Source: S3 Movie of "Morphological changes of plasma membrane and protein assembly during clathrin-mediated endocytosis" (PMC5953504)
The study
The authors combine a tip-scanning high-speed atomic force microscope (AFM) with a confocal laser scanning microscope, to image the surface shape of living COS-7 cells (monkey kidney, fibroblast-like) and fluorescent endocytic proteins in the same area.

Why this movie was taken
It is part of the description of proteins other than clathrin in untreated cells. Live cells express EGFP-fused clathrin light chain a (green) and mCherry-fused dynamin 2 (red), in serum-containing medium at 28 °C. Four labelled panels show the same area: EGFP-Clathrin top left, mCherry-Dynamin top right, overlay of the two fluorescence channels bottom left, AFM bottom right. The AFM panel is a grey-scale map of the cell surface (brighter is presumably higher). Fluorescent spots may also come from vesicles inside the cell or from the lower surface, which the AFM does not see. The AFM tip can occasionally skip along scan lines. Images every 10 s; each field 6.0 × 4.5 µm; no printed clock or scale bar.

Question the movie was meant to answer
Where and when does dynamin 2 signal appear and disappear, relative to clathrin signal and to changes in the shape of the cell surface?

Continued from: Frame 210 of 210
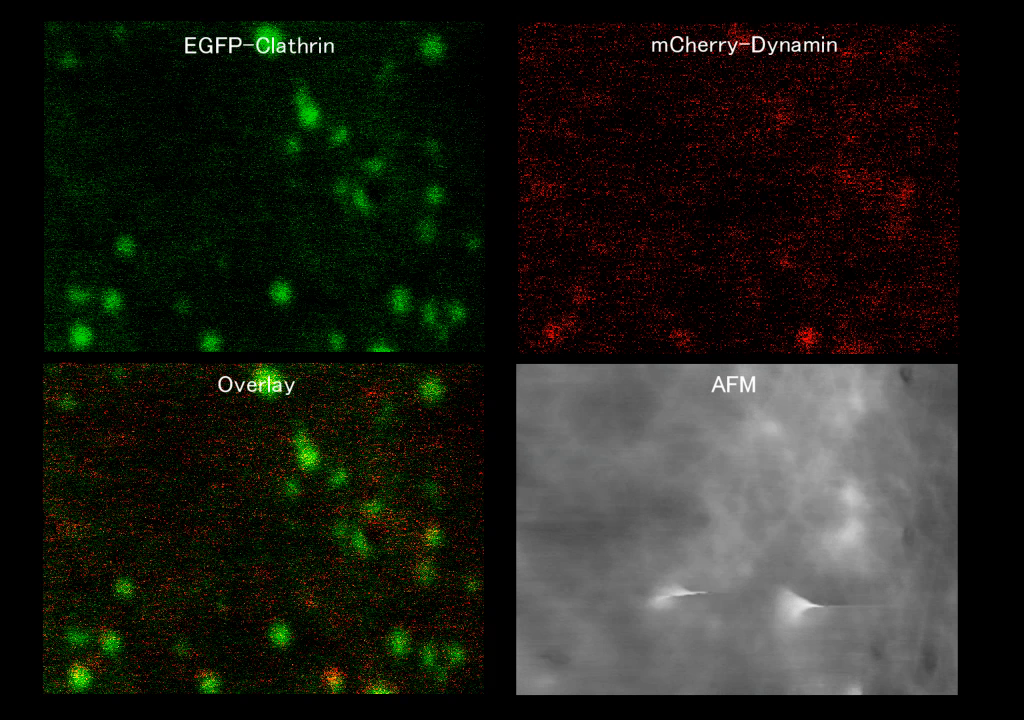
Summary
The COS-7 cell takes up membrane through unsynchronised clathrin pits: a coat assembles, the surface opens, dynamin 2 gathers, the opening seals, and the coat is lost. Over about 35 minutes this order recurred many times. Around 11 min (frame 68), three open pits were replaced by small swellings within about 20 s as dynamin peaked, and their clathrin was gone or nearly so about 30 s later. By about 20 min (frame 120), the top pit showed assembly over 40 s, an opening that widened and then shrank as dynamin rose, closure with a slight swelling at the dynamin peak, and loss of most of the coat within 20 s. Similar cycles continued to 34.7 min (frame 209), and the last pit sealed at 34.8 min (frame 210) before its coat's fate could be seen. Swellings probably reflect local actin: in the study's companion movie with an actin marker, that marker is stronger on average at transient surface bumps. Scission itself was never visible; it is inferred from closure followed by coat loss. Meanwhile, tall folds, probably actin ruffles, travelled across the surface independently of the nearly stationary coats.

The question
The movie answers it largely: the usual order is clear, but not its timing below 10 s. Dynamin 2 appears at existing clathrin spots, usually late in the open stage. Averaged over about 70 strong bursts, the opening is present until about 20 s before the dynamin peak and mostly gone in the frame before it, and a swelling stands at the peak and 10–20 s after. Clathrin is strongest at the peak, about half 20 s later and nearly gone by 40 s, so dynamin leaves before or with it. The intervals up to frames 68, 120, 131, 203 and 209–210 show this best. Exceptions are weak dynamin on a pit open for at least 60 s (by frame 108), dynamin peaking beside a still-open pit (frames 120, 209), swelling before dynamin (frames 120, 178), dynamin lingering on a spread coat (frame 193), and coats lost with weak or no clear dynamin (frames 58, 144, 178): roughly a quarter of the losses that could be followed, many of them dim coats. Sampling every 10 s, noisy dynamin signal, clathrin dimming until about frame 91, and an offset between AFM and fluorescence that reverses near the left edge limit precision.

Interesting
1. Dynamin 2 without clear clathrin accompanied some tall folds (frames 48, 95, more weakly by 209). It may belong to a ruffle-actin pool, as in lamellipodia of other cells (PMC3978067); moderate to low confidence, because the signal was diffuse and intermittent. Adding an actin marker, then inhibiting Arp2/3, would test whether fold and dynamin depend on branched actin.

2. Clathrin returned at or beside recent sites, and adjoining coats took dynamin in succession (frames 40–48, 108, 193–209). This suggests nucleation hotspots or clusters cut in turn; moderate confidence, since unresolved neighbours could mimic reuse. Super-resolution imaging with an adaptor marker, compared against randomised positions, would separate these.

3. Pits waited open for variable times, from about 20 s to over a minute and a half, but closed and uncoated quickly once dynamin rose strongly. A threshold such as neck width or collar assembly may gate closure; low to moderate confidence. Faster imaging of genome-edited dynamin 2, alongside GTPase- or assembly-defective mutants, would show whether dynamin amount, neck shape or GTP hydrolysis sets the wait.

